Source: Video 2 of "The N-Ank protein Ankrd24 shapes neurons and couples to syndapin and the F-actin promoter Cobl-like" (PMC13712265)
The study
The authors ask what the ankyrin-repeat protein Ankrd24 does in the shaping of developing neurons. Among other tests, they film cultured primary rat hippocampal neurons expressing either GFP-tagged Ankrd24 or GFP alone, and score the dendrites in 3D time-lapse recordings.

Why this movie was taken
It is an example of the control condition, a neuron transfected with GFP only. The single grey channel is GFP, which is not fused to Ankrd24 here and serves to show the shape of the cell. One panel shows a segment of dendrite about 20 µm long. Each frame is a maximum intensity projection of a 3D stack. Stacks were recorded every 10 s for 6 min (36 time points, played at 5 per second; the file repeats frames). Scale bar 1 µm; no clock is printed. The paper does not say what the separate round bright spots or the faint grey areas beside the dendrite are.

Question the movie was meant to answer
Does the outline of a control dendrite change over these minutes, and if so where, how and how often?

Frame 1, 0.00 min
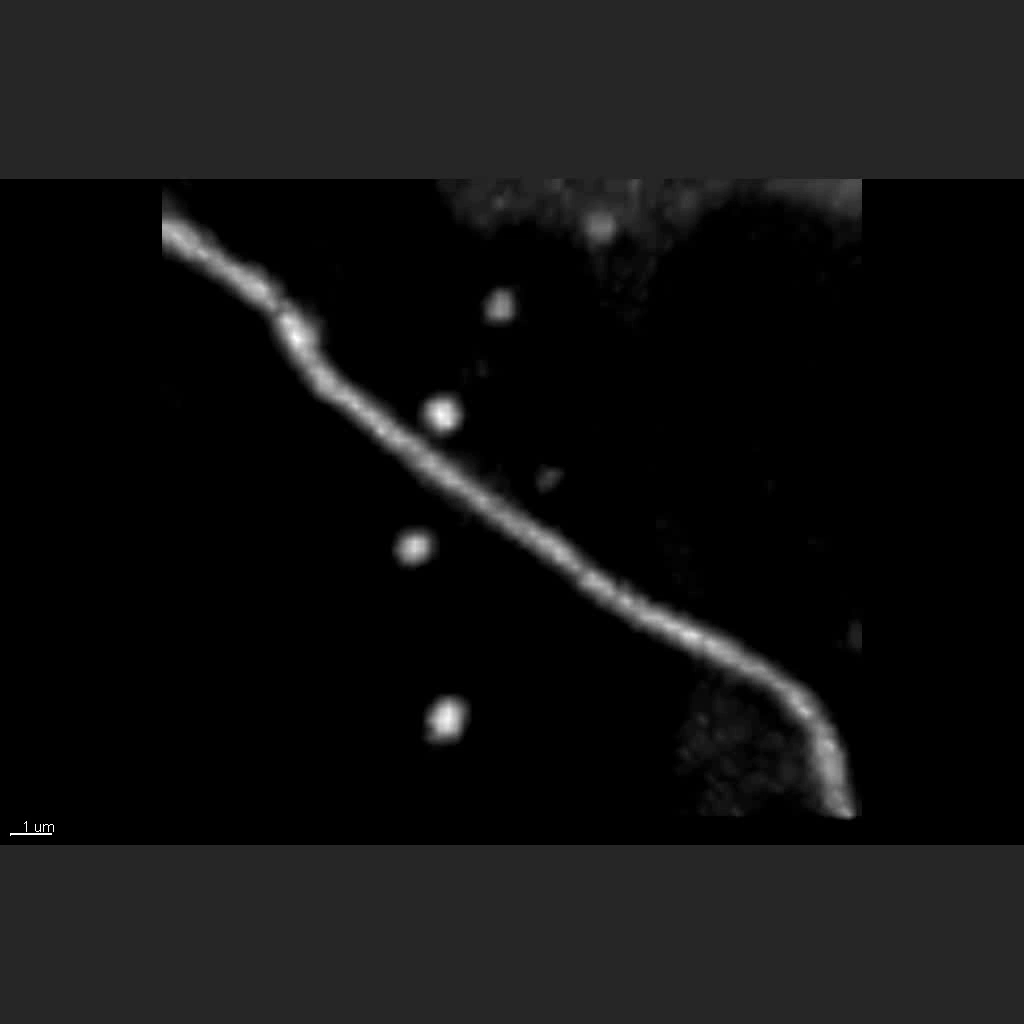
This stretch of dendrite belongs to a developing hippocampal neuron, and soluble GFP fills its cytoplasm, so the signal reports local volume and outline rather than any particular structure. From other work, a dendrite like this has a core of microtubules that supports the shaft and carries transport, surrounded by a cortex of actin and spectrin beneath the membrane. New protrusions start when actin assembles at a small patch of cortex and pushes the membrane outward; in cultured hippocampal neurons an actin patch preceded 89% of filopodia (PMC4381785). Many filopodia are short-lived, and a few are invaded by microtubules and become branches. Because this neuron carries GFP without added Ankrd24, it should show how often a control dendrite does this by itself, the baseline for judging Ankrd24.

At the start the dendrite is an unbranched process of fairly even calibre, about 0.55 µm across at half its brightness, with no clear filopodium. The shaft widens to about 0.7 µm at one bend near one end, which could be a local cytoplasmic swelling, cargo or an early bulge; one frame cannot separate these. Very thin filopodia hold little GFP and could be missed. A very dim speckled streak lies just off the shaft on the side facing the grey neighbouring area; it could be a fine process or background. The round bodies beside the shaft show no visible connection to it; they may be debris or pieces of other cells, so I do not count them as protrusions.

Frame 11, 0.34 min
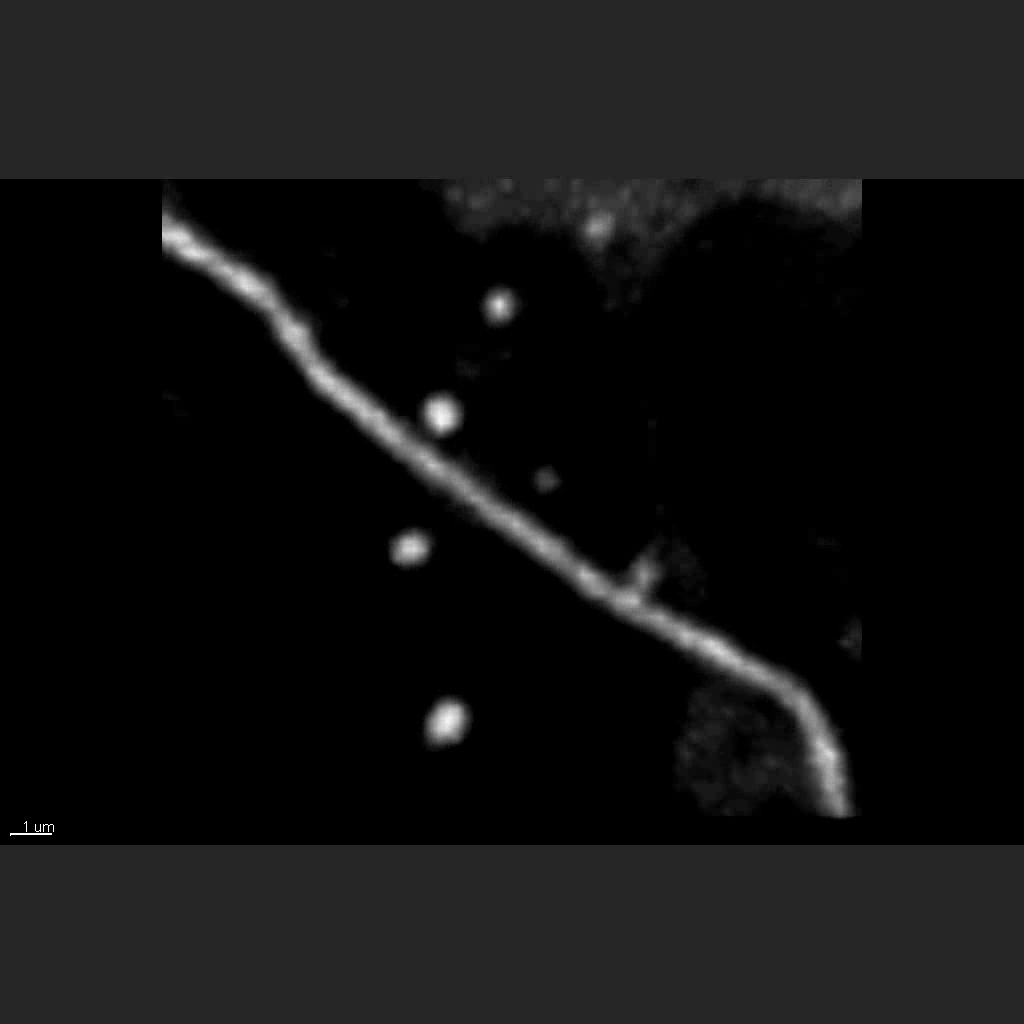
The dendrite has begun its first protrusion: a short, filopodium-like process about 1 µm long now stands on the side of the shaft, between its middle and the sharper bend. That flank was smooth until just before. The process appeared between two successive recorded images without a clear bulge beforehand, then became brighter and slightly longer, so GFP-filled cytoplasm followed it out.

About 0.8 µm in one step is compatible with fast local actin assembly pushing the membrane outward, probably from a small patch of cortex, though GFP cannot show the actin. The rate is uncertain: the step lasts about 4 s on this clock, but 10 s if each different image is one of the 10 s stacks. A thin filopodium already present but too dim to see, or one pointing along the optical axis, could also have filled or tilted into view. The faint haze beside its tip lies on the dim streak that was there before the process appeared, so it is better read as a separate, older structure than as the process's own membrane veil.

The rest of the shaft keeps its calibre. The widening at the other bend has shrunk rather than extended, which argues against an early protrusion there.

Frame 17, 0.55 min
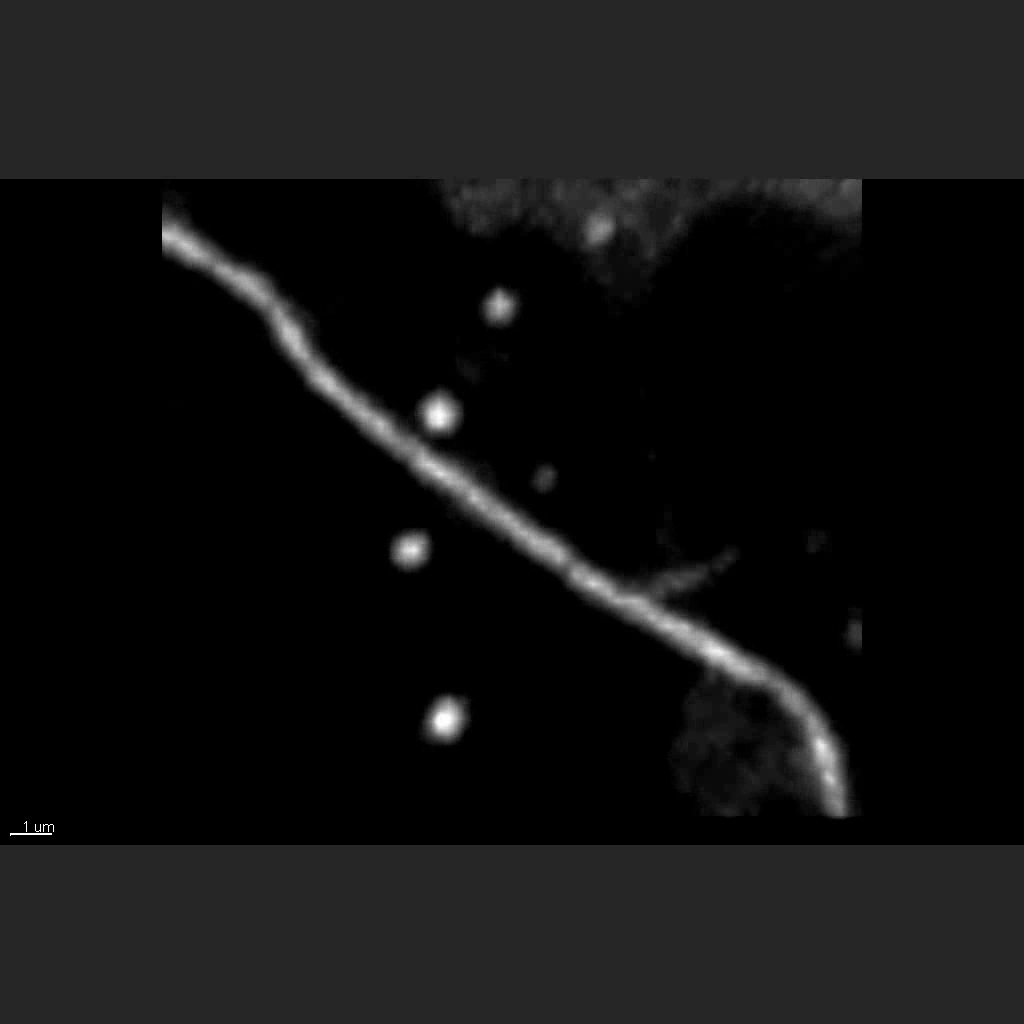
The filopodium is still growing, and it swings and bends as it does so. Its length on the projection has roughly doubled, to about 2.4 µm. It first stood nearly upright, then arched over toward the sharper bend of the dendrite, and finally straightened into a slanting process. A persistent base with a mobile tip suits a slender actin bundle that elongates at its tip while flexing or being pulled by cortical flow and myosin, though GFP cannot show which. Some of the gain may be a process tilting into the image plane, which the projection cannot exclude.

The process has also dimmed and lost its brighter foot, so cytoplasm has spread along a thinner extension or drained back into the shaft. That does not look like a consolidating branch, which would be expected to thicken at its base. The dim streak stays where it was while the filopodium sweeps past it, which again suggests two different structures. Elsewhere the shaft sprouts nothing new, so remodelling stays local.

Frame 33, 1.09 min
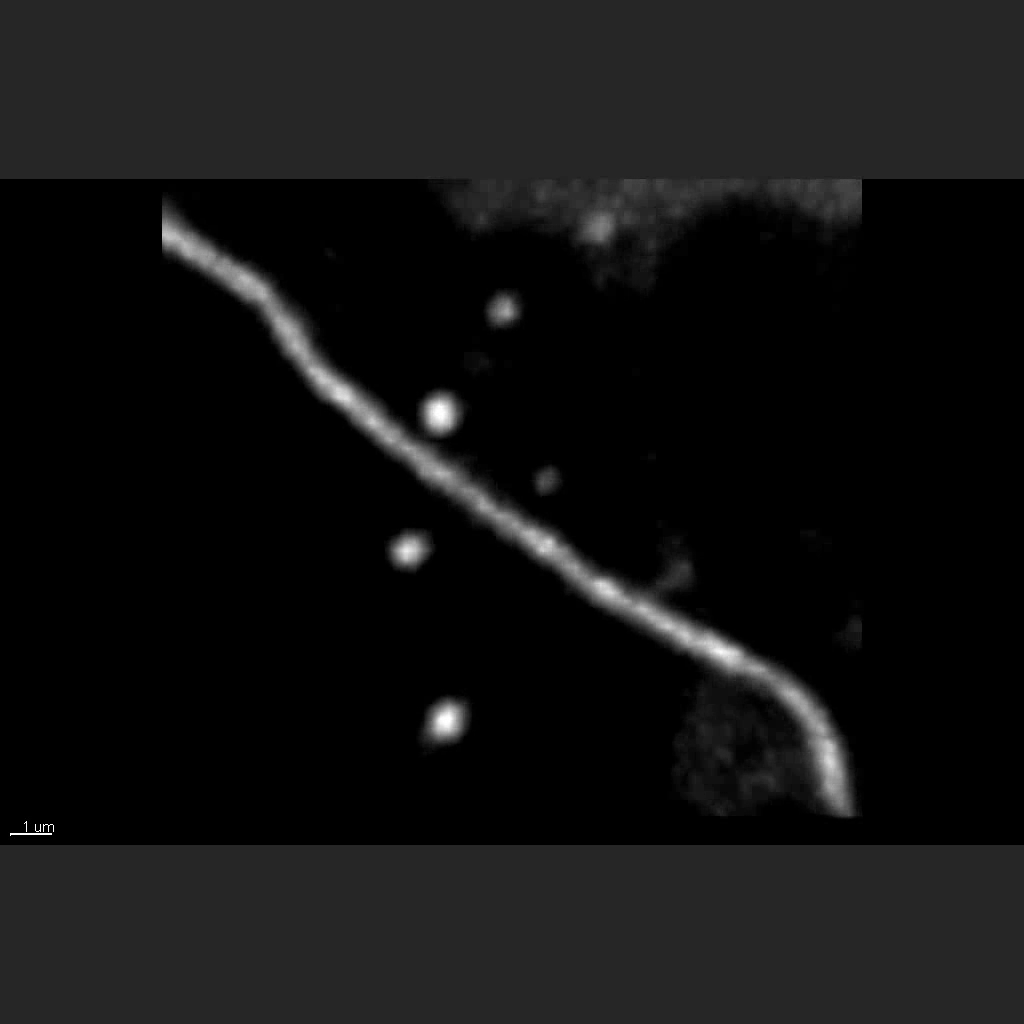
The filopodium has switched from growth to retraction, but has not collapsed completely. Its thin outer part, nearly 1 µm, was lost in one step between successive recorded images, about 4 s on this clock; a dim tip reappeared briefly and then went too. A stub of about 1.3 to 1.6 µm then persisted on the same base, with a blunt, slightly swollen tip, and swung back toward upright.

Probably actin assembly at the tip slowed or stopped while rearward flow and filament disassembly continued. Membrane and GFP-filled cytoplasm would then gather in the swollen end. A distal part tilting along the optical axis or thinning below detection could also shorten the projection, and the brief return of the tip shows that some of the loss may be of this kind.

The stub ends with less than half of the signal it held at full length, and with no thickening at its base, so nothing suggests that it is becoming a branch. The dim streak beyond its tip keeps its place. The shaft sprouts nothing else, and the swelling at the other bend only comes and goes.

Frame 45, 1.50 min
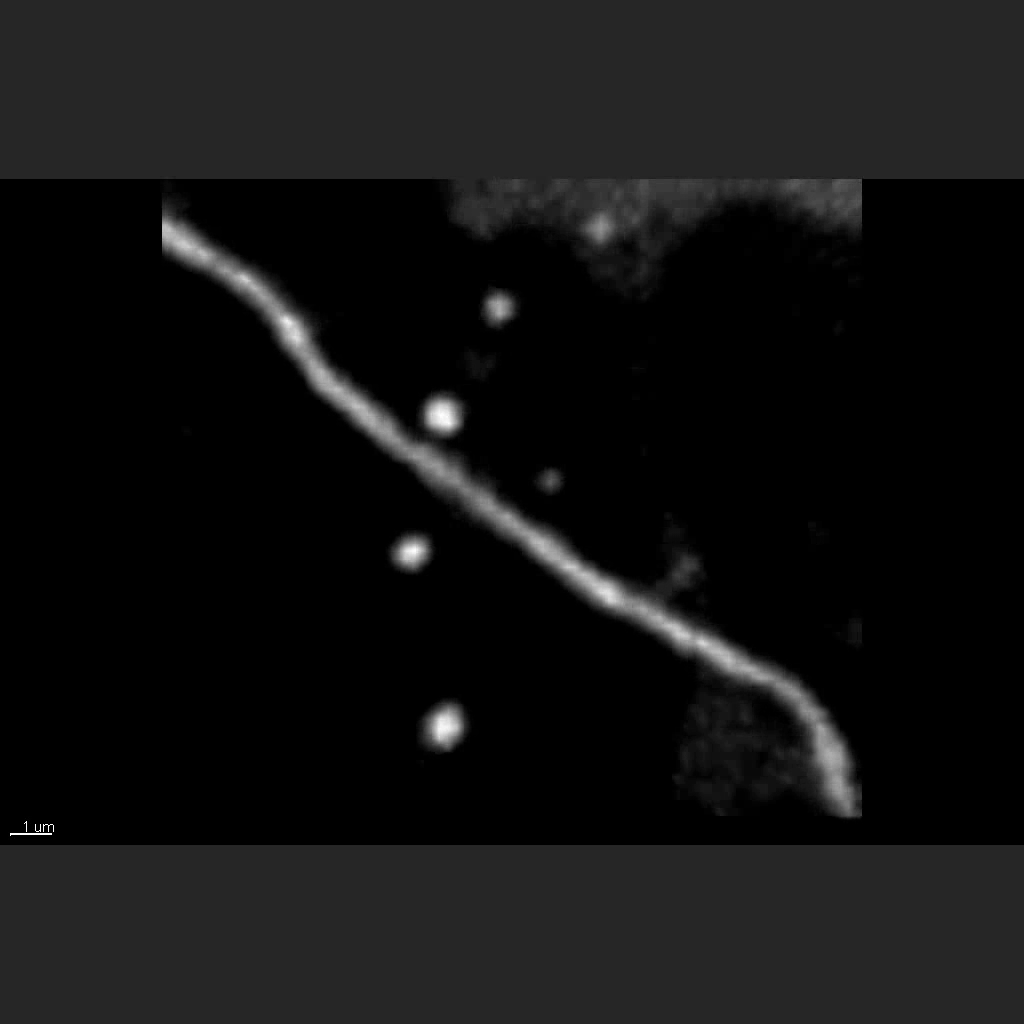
The filopodium has paused: it neither completes its retraction nor regrows. The stub keeps its base and stays about 1.3 to 1.6 µm long, while its dim, blunt tip changes shape from image to image. The tip rounds into a small head on a thinner neck, then ends irregular and slanting away from the shaft. The pause lasts about 25 s on this clock, or about a minute if each different image is a separate 10 s stack.

A steady length with a restless tip suggests that actin assembly and disassembly roughly balance, with a short bundle probably still anchored in the cortex. The haze beyond the tip stays on the line of the older streak, so it gives no sign of a ruffling veil. The neck stays thin and faint, with no sign of consolidation into a branch, although GFP cannot report microtubule entry.

A tiny bump at the gentler bend appears briefly and vanishes, too fleeting to count as a second protrusion. The shaft otherwise keeps its outline.

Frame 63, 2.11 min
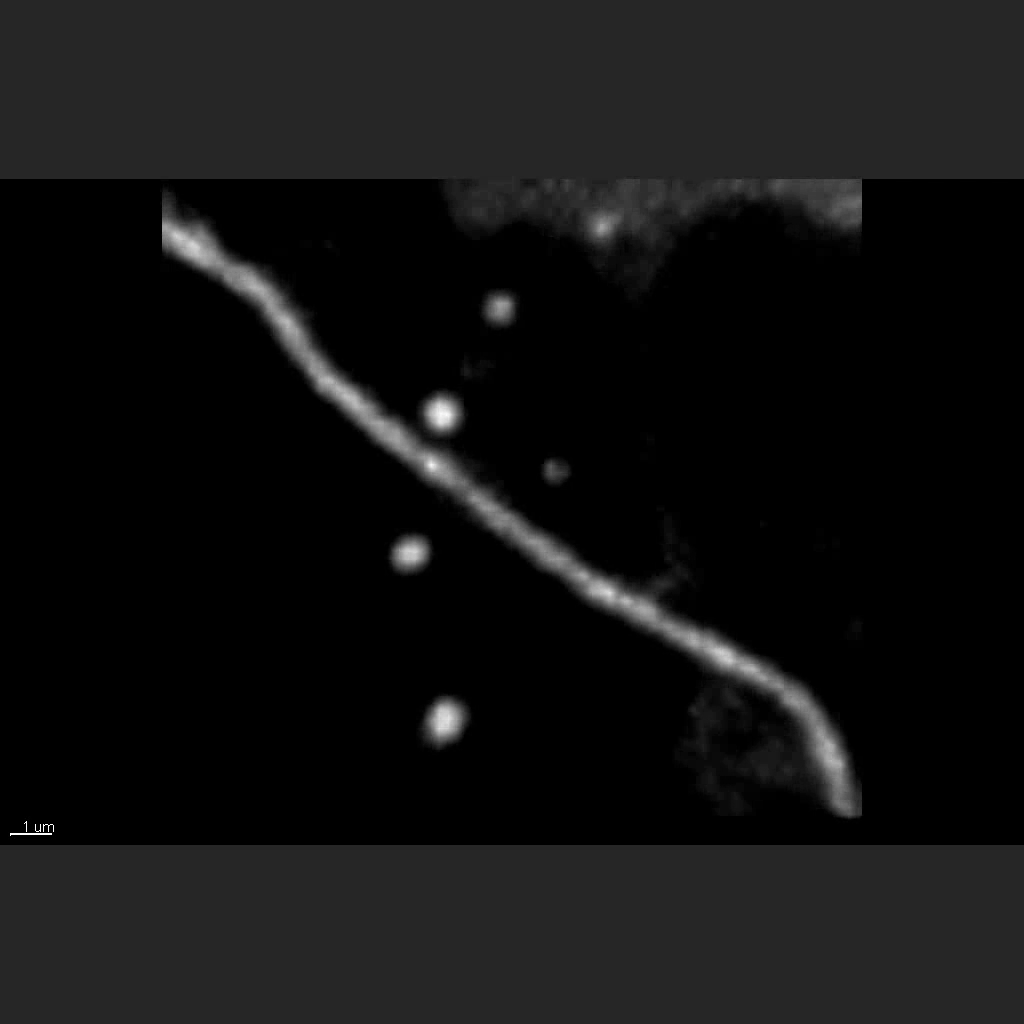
The filopodium's pause is giving way to a slow withdrawal, in which it loses both length and volume. Its small head lasts through the first half of the interval, then disappears between neighbouring images, leaving a fainter, thinner process. It ends as a dim thread of about 0.7 to 1 µm on the same base, roughly half its length and a quarter of its signal at the start.

GFP-filled cytoplasm has probably drained back into the dendrite as the swollen tip membrane was drawn in or flattened, while a remnant of the actin bundle kept the base in place. A tip tilting along the optical axis could also look thinner. As the filopodium shortens, the dim streak is left standing beyond it, where it lay before any filopodium formed. The streak therefore does not belong to the retracting tip alone, and it may be a fine process of this dendrite or of a neighbour.

This thinning further weakens the case for a branch. The rest of the shaft starts no lasting protrusion; a slight roughness at its end beyond the gentler bend appears only in the last image.

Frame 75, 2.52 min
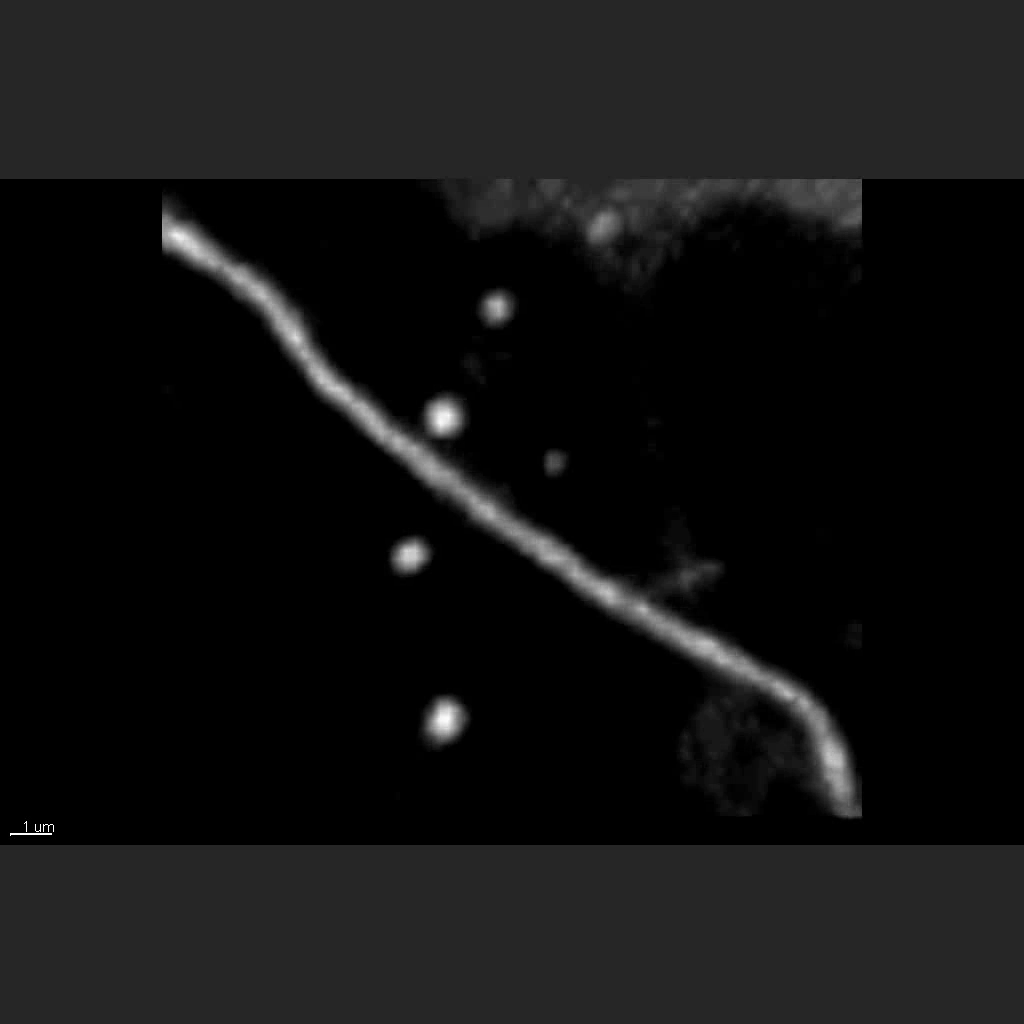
The filopodium has reversed its withdrawal and is growing again from the same base. For the first half of the interval it is still a stub of 1 µm or less. Its foot brightens and a small blunt head reforms, so GFP-filled cytoplasm returns before it lengthens. It then extends to about 2 µm over two or three successive images, slanting away from the shaft toward the sharper bend.

The withdrawal was therefore partial, not the start of final loss. An actin remnant may have stayed in the cortex and resumed assembly, or nucleators may have gathered there again; either would explain regrowth without a new site. A process tilting back into the image plane could add to the apparent gain.

While the filopodium is short, the dim streak stands beside it as a separate strand with a gap between them. When the filopodium extends it crosses the foot of this strand, and the two together look like a fan with an upright arm. Overlap explains this better than a membrane veil. The strand has also become somewhat brighter near the dendrite, so it may be filling, thickening or moving into the imaged depth. The filopodium's base stays thin, without branch-like consolidation, and the shaft starts nothing else.

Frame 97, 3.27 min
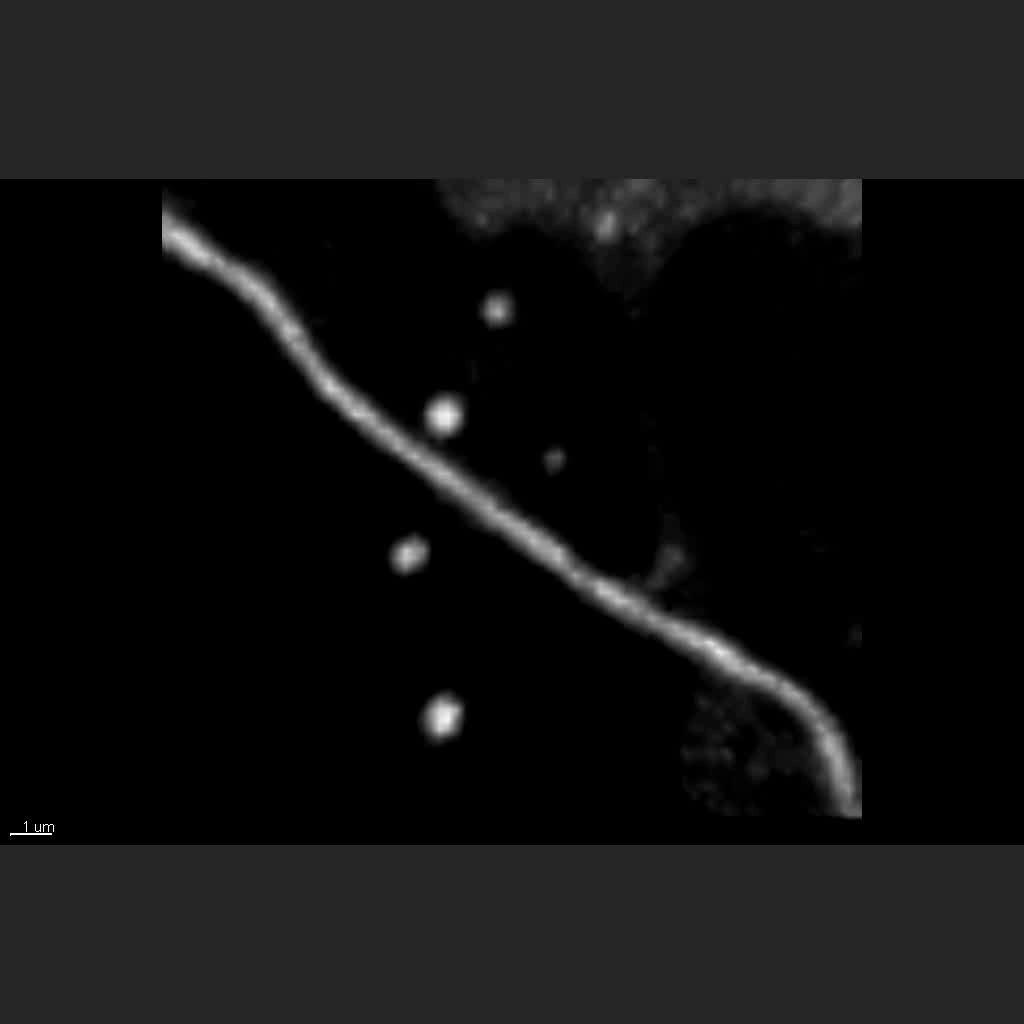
The filopodium has gone through another full cycle, shortening and regrowing from nearly the same base in a new direction. From about 2 µm it sinks toward the shaft and shortens gradually, image by image over roughly 0.4 min, to a dim stub of about 0.9 µm. It then extends to about 1.8 µm within two images, now much steeper, and brightens strongly as cytoplasm enters. Finally it shortens to about 1.4 µm, with a small head on a thin neck.

Slow shortening and fast regrowth suit a balance that drifts toward disassembly until actin assembly restarts in a burst. Outgrowth has now restarted twice here, so the cortical patch may keep an actin remnant. Alternatively, nucleators may gather afresh: in similar neurons, sites of repeated protrusion collected Cobl-like and syndapin I before each attempt, and both faded from the base afterward (PMC8282341). The new angle could mean that the old bundle pivoted or that a second bundle grew from the same foot; GFP cannot separate these. Tilting along the optical axis could exaggerate the length changes.

The neck remains slender, so repeated growth has not consolidated a branch. The rest of the shaft starts no lasting protrusion.

